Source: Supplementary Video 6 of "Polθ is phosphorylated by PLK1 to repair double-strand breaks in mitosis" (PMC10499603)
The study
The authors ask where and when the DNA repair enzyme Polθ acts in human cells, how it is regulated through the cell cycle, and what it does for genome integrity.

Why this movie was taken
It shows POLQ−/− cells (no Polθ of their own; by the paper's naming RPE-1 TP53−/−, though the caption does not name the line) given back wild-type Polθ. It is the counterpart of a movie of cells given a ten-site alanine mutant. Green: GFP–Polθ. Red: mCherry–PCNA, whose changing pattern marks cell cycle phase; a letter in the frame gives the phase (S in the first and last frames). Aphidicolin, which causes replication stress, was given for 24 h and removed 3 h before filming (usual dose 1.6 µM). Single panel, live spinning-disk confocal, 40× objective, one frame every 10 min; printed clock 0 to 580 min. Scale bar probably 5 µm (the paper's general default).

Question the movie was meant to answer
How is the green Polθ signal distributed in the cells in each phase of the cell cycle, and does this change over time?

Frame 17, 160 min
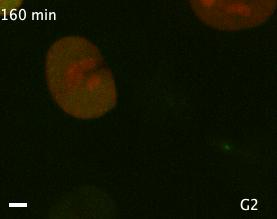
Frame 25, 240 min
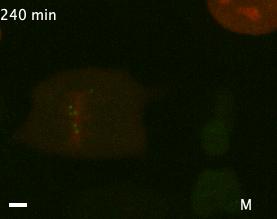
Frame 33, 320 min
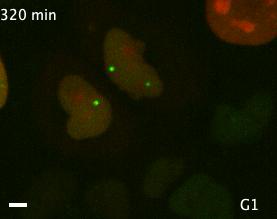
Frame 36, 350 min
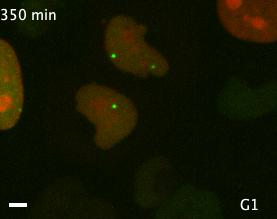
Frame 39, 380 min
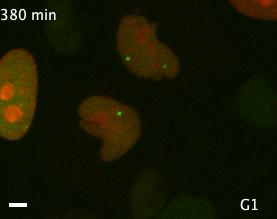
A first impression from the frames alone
About eight small mitotic Polθ foci give way to one dominant focus per daughter, which brightens during mitotic exit. Seen: several weak foci lie along the plate at 230-240 min. By 260 min each daughter holds one bright focus, which is stronger at 270 min and then holds more Polθ than all the plate foci together (my earlier estimate). Inference: scattered lesions may cluster, or most may resolve while one pair becomes a seed that keeps recruiting Polθ after mitotic kinases fall. If mitotic phosphorylation only started binding, growth after anaphase would need a second, self-sustaining step such as condensation, tethering or continued end processing. Foci outside the focal plane at 240 min are the main alternative.

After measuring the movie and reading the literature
Repair-enzyme spots become few and bright after division
In one followed human cell, six to eight faint spots of the repair enzyme Polθ on the dividing chromosomes were followed within about 30 minutes by one bright spot in each daughter nucleus; the paper already shows this kind of change, and how it happens was not tested.

Three limits come first. No focus can be followed through anaphase at 10-min frames, depth is unknown, and no perturbation at mitotic exit was filmed. What follows is what one cell shows, with three other wild-type-Polθ divisions and one 10A division for comparison.

In the followed cell, six to eight weak Polθ foci lie on the chromosomes at 220-240 min. At 270 min each daughter holds one bright focus. Their sum, 5922, is 2.6-2.9 times that at 230-240 min, and each alone exceeds the plate. The detector finds nothing in mitotic cytoplasm, and a neighbouring nucleus is steady. Whole-cell Polθ does not rise, so this is redistribution. Two details need narrowing: only one daughter's focus brightens strongly between 260 and 270 min, and the other daughter gains a second focus at 280 min.

Raw focal signal rises in 4 of 4 wild-type divisions: about 3.6-7.4 times in Video 2, 1.3-3.1 times in Video 3 while mitotic foci are visible, and at least 7 times in Video 5, which is saturated. The change from six to eight foci to one per daughter occurs in 1 of 4. Clustering is therefore not supported as a rule.

Part of the rise may be simple. Polθ dispersed in the mitotic cell returns to two small nuclei, so ambient signal rises 2.4-2.8 times here. Corrected for this, summed focal signal changes only about 0.8-1.6 times, depending on method, while the brightest focus still more than doubles. Two results oppose concentration as the whole story. The late-G2 nucleus has similar ambient Polθ with only 0-2 faint detections per frame. In Video 3 mitotic foci fade at steady ambient signal, and its brightest focus shows no clear corrected gain. Corrected gain is thus seen in 2 of 3 usable divisions.

The 10A division supports a need for the mitotic phosphorylation sites: test foci placed in its mitotic frames are recovered, yet only 0-1 native detections appear per frame, and no bright G1 focus follows. Focal plane remains the main rival, since Video 3's foci vanish for 20 min and one returns.

The paper already presents G1 Polθ nuclear bodies, their brightness against S-phase foci (Extended Data Fig. 9c), and faint mitotic foci beside bright daughter bodies in this experiment (Extended Data Fig. 10b). A review describes TopBP1 foci passing into 53BP1 bodies in the same way. What remains new is a small, mixed measurement: the concentration-corrected focal budget.

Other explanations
1. Focal-plane sampling hides bright or many foci in the tall mitotic cell: 20% as main cause. For: in Video 3 foci fall from 2216 to 313 and 157, then 2132; here one daughter has none at 250 min; the live Methods passage read states no z-stack or projection. Against: the step occurs in 4 of 4 wild-type divisions, and visible plate foci stay weak over three consecutive frames here.
2. Clustering of scattered lesions into one: 7%. For: count falls as brightness rises here, 1 of 4 divisions. Against: no merging seen; Videos 3 and 5 end with as many or more foci than at metaphase, and Video 2 has two per daughter.
3. Self-sustaining growth, for example condensation or continued end processing: 10%. For: corrected focus brightness doubles or more in 2 of 3 usable divisions, and concentration alone fails in late G2. Against: nothing here tests it, and foci fade from about 350 min.
4. Gain step, rising total protein or noise: under 3%; neighbour, whole-cell and cytoplasm controls oppose them.

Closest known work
PMC10499603 (source, opened): nearest; same cells, G1 bodies and 10A loss. It lacks a same-cell intensity budget across mitosis. PMC5751214 (opened; review of 53BP1 nuclear bodies): bodies often form symmetrically in both daughters at mitotic exit, and TopBP1 foci form after mitotic entry, fade as mitosis progresses and transition into 53BP1 bodies. Same mother-to-daughter logic, different protein; the source paper finds Polθ bodies rarely overlap 53BP1. PMC10307639 (opened): CIP2A-TOPBP1 clusters micronuclear fragments through mitosis, biased to one daughter; here both daughters get a focus. PMC12661054 and PMC9288427 (opened): TOPBP1-CIP2A on mitotic chromatin; no Polθ growth into G1 in the passages returned. PMC4539992 (TopBP1 at mitosis and G1 transmission): could not be opened. PMC9602295 (abstract only): limits of evidence for condensates in repair foci. Left as new: only the concentration-corrected focal measurement.

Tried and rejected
Noise, gain step and rising total Polθ: opposed by controls. Clustering: no merging seen. Discarded numbers: 260-min summed counts, which include chromatin texture; Video 2 totals and 10A G1 boxes contaminated by printed letters or the arrow; Video 2 at 500-540 min (textured chromatin); Video 3 at 700 min and all of Video 5 for ambient correction (masks include cytoplasm). My earlier statements of a two- to fourfold corrected rise in Videos 2 and 5 and a 2-3x gain at survivors are withdrawn as general: Video 3 does not show it and Video 5 cannot be corrected. Video 5 G1 foci are clipped (up to 14 saturated pixels), so its raw ratio is a minimum.

